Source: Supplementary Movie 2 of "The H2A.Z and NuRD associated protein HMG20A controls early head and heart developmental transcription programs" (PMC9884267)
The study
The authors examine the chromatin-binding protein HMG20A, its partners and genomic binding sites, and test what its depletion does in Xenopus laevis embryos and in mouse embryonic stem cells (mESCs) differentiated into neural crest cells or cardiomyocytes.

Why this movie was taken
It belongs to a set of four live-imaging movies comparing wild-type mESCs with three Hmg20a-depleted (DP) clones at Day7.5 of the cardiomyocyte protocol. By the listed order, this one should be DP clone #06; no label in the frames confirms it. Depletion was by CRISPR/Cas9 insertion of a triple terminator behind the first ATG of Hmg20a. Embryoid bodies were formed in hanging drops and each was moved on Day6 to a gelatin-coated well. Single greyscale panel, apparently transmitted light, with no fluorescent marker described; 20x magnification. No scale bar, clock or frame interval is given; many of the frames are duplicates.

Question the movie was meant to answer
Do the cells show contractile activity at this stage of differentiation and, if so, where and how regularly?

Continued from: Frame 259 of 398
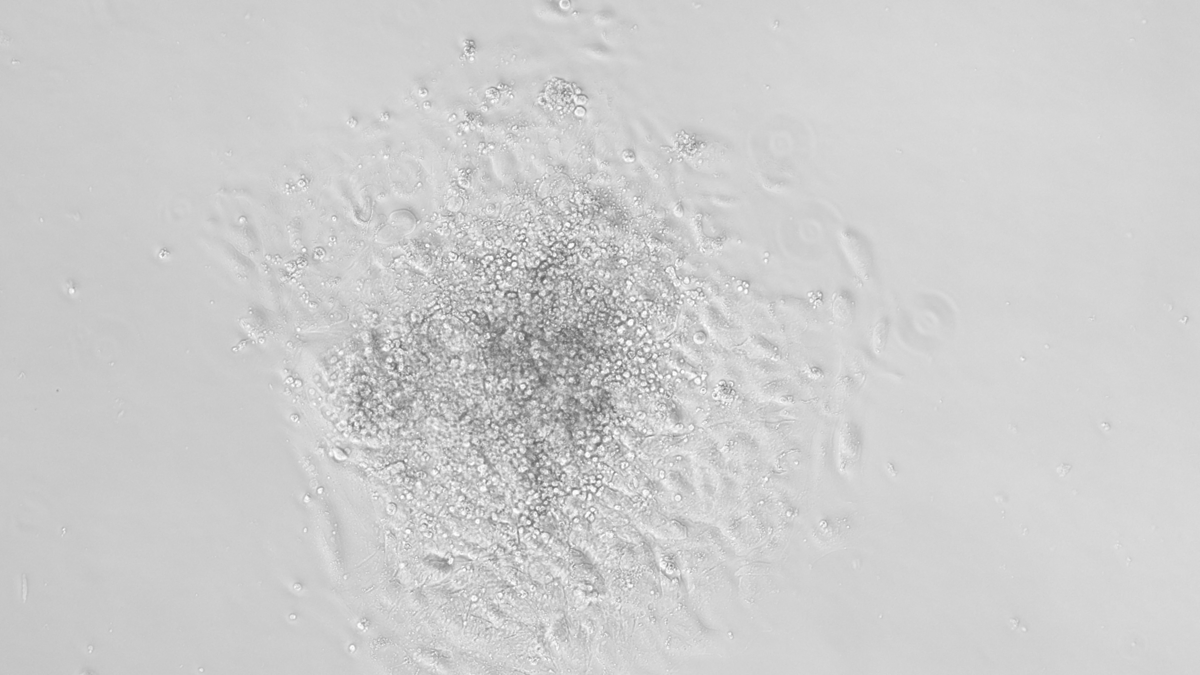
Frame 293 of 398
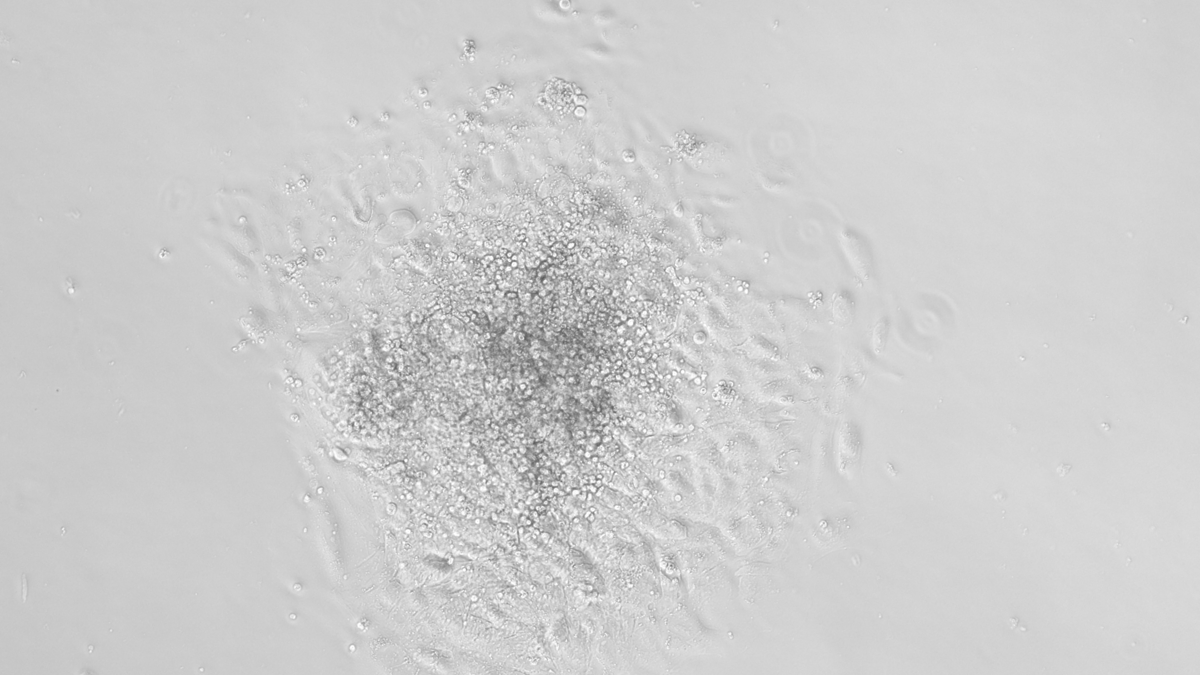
The embryoid body still shows no beat. The side lobe, the vesicle-like structure on its edge, the small cell cluster beyond it and the long, flat outgrowth cell keep the same spacing, and only faint, out-of-focus particles in the medium visibly shift.

Gross collapse of the culture is an unlikely reason for the quiet, because the outgrowth cells remain spread and attached, with no visible rounding up or retraction. Attachment does not report cardiac health, however. Spontaneous pacing is temperature-sensitive, since ion channels and calcium pumps work more slowly in the cold, so cooling on the microscope could slow or stop beating even in competent cardiomyocytes. The wild-type culture in the companion movie beats regularly at the same stage, which argues against a general failure of the recording set-up and strengthens a link to HMG20A loss. Temperature is not given for either recording, so the argument is not complete.

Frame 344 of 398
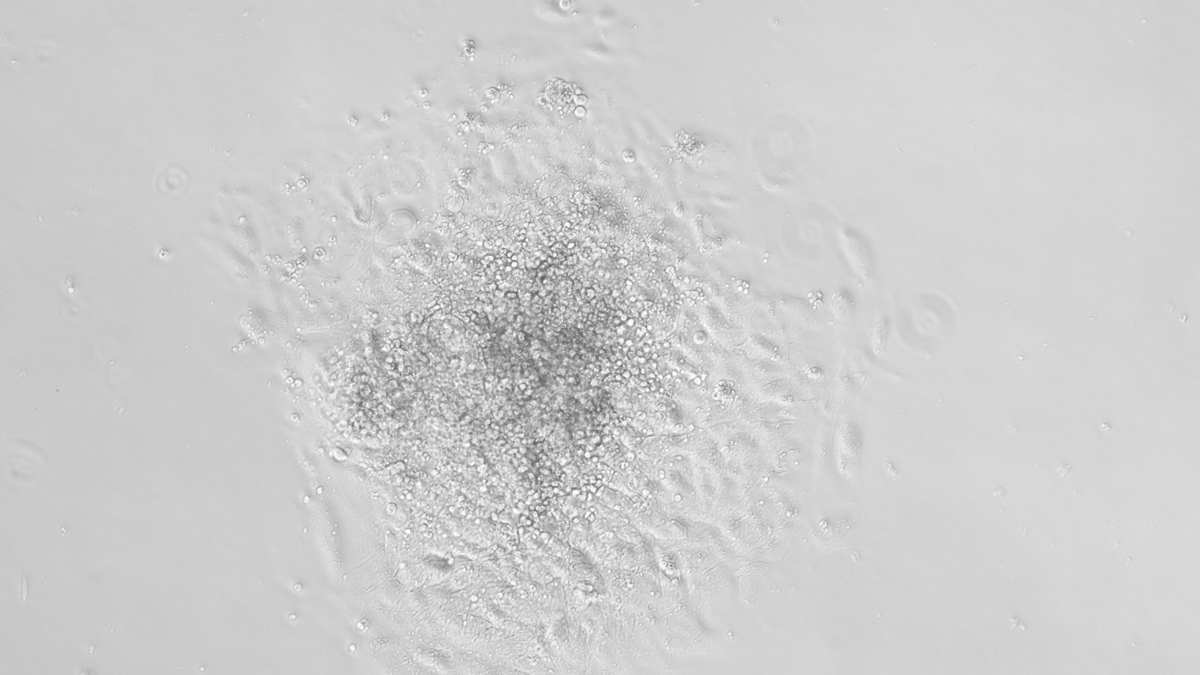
The embryoid body still shows no contraction. The side lobe, the vesicle-like structure on its edge and the rounded cells and thin outgrowth beside it keep their spacing. The visible change is in suspended particles: one beside the outgrowth gains contrast step by step while the tissue stays equally sharp, which argues against a focus shift. The same particle faded and recovered earlier, so it is probably turning or bobbing in depth, not settling.

That particle offers a modest independent check. A strongly beating mass can rock the fluid around it, so nearby floating debris would be expected to jiggle back and forth; this particle instead keeps gliding past the outgrowth in one direction at nearly its earlier pace, as slow convection would carry it. A weak or deep twitch might not stir the medium enough to register. The evidence still points to no strong, regular beating in these probably HMG20A-depleted cells, without showing whether cardiomyocytes are missing, delayed or present but inactive.

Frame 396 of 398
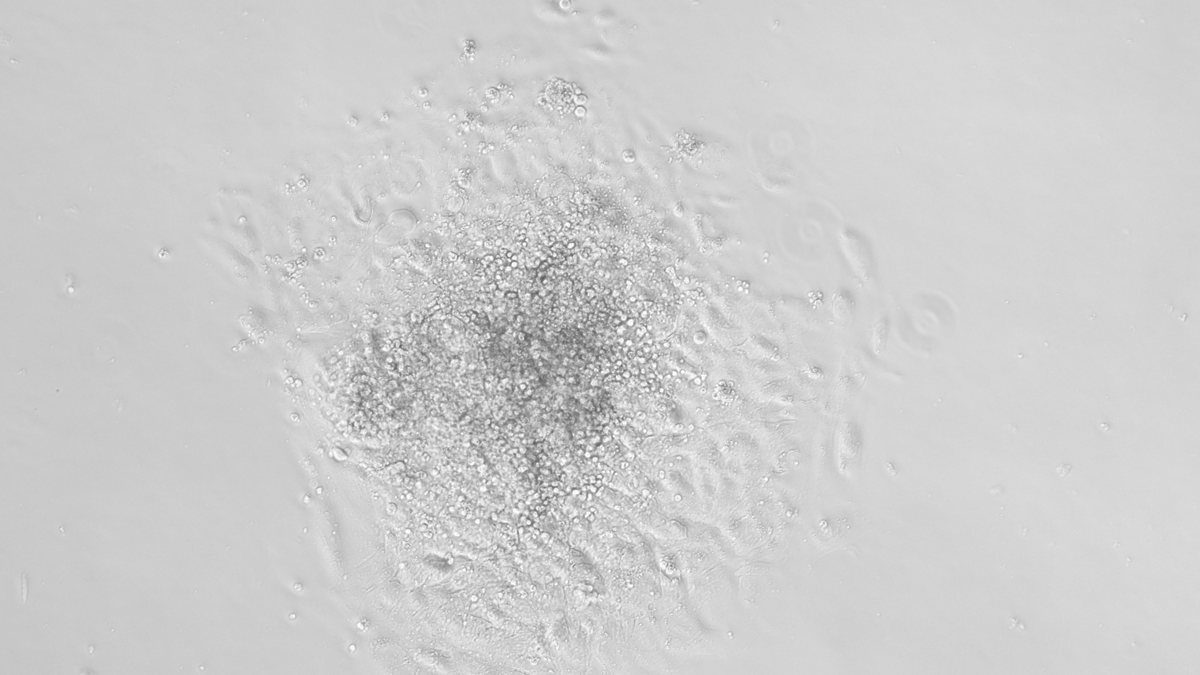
The embryoid body reaches the end of the movie without a visible beat: core, side lobe, rounded cells and thin outgrowth keep their spacing. The blurred particle near the outgrowth fades again while it keeps gliding in the same direction, which fits slow convection with turning or bobbing.

For the movie's question, this embryoid body gives no sign of contractile activity, so there is no beating site or rhythm to describe. The companion wild-type culture contracted about nine times in a movie of similar length, and the movies of the two other depleted clones show no such rhythm, which argues against a quirk of this clone. The cells remain attached and spread, so probable HMG20A loss has not prevented adhesion or outgrowth; the missing function is rhythmic shortening. Cardiac troponin staining would show whether cardiomyocytes formed, while electrical pacing with calcium imaging could test whether they lack a pacemaker or cannot couple excitation to contraction.

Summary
In a differentiating embryoid body, some mesodermal cells can become cardiomyocytes. Their spontaneous depolarization lets calcium in, sarcomeres shorten, and gap junctions spread the excitation so that a patch beats together. HMG20A is thought to help chromatin regulators control such gene programmes, so its loss could disturb this one.

At frame 1, this embryoid body, probably from depleted clone #06, had already attached, with a multilayered core, a dense side lobe and a thin outgrowth of flat cells. Through frames 76, 155, 259 and 396, core, lobe and outgrowth cells kept the same spacing, with no shortening and recoil. A blurred particle glided past the outgrowth in one direction from frame 1 to 396, fading and sharpening on the way, so real time passed while the tissue stayed still. A few loosely held rounded bodies crept or turned slowly, without springing back. The outgrowth cells moved by no more than about a fiftieth of a body length, so the recording is too short to follow spreading. Without a clock, frame numbers are the only times available. Adhesion and outgrowth had occurred; rhythmic contraction was not seen.

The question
The cells show no visible contractile activity, so there is no beating site and no rhythm to measure. About 60 distinct images lie among the 398 frames, one roughly every seven frames, and none shows a patch shortening and recoiling. The companion wild-type movie, with the same cadence, shows what was expected: one tissue mass contracts nine times, 38 to 43 frames apart, and a second beats eight times a little less regularly. Cyclic movement in this core is about thirty times smaller than in strongly beating wild-type tissue. The movies of the two other depleted clones show no such rhythm either.

The movie therefore answers well for this embryoid body: it does not beat at a wild-type strength or pace. Rare twitches, or ones too deep to move the visible layer, remain possible. The comparison fits a requirement for HMG20A but does not prove it: each movie shows a single field, and the wild-type masses are also thicker than this flattened one, which might itself affect cardiac differentiation. It cannot show whether cardiomyocytes are absent, delayed or silent. That needs counts over many embryoid bodies, later days, cardiac markers and rescue with HMG20A.

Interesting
First, many rounded, refractile cells sit on the core, and granular clusters lie in the outgrowth. They could be dying cells, or loosely attached living ones. I am sure they are present, but unsure of their state. Cleaved caspase-3 and viability staining, compared with wild type, would test whether depletion reduces survival.

Second, several elongated cells at the outgrowth edge lie along the margin rather than pointing outward. This could reflect tension along the edge, or cells that have stopped advancing. I am moderately sure of the orientation and unsure of the cause. Actin and focal-adhesion staining, longer time-lapse and myosin inhibition would test it.

Third, the dense side lobe stays distinct from the main core throughout. It could be a separate differentiation niche, or simply uneven flattening after transfer. I am fairly sure of the lobe, but its identity is a guess. Staining for pluripotency, mesoderm and cardiac markers across several embryoid bodies would show whether it is a recurring domain.

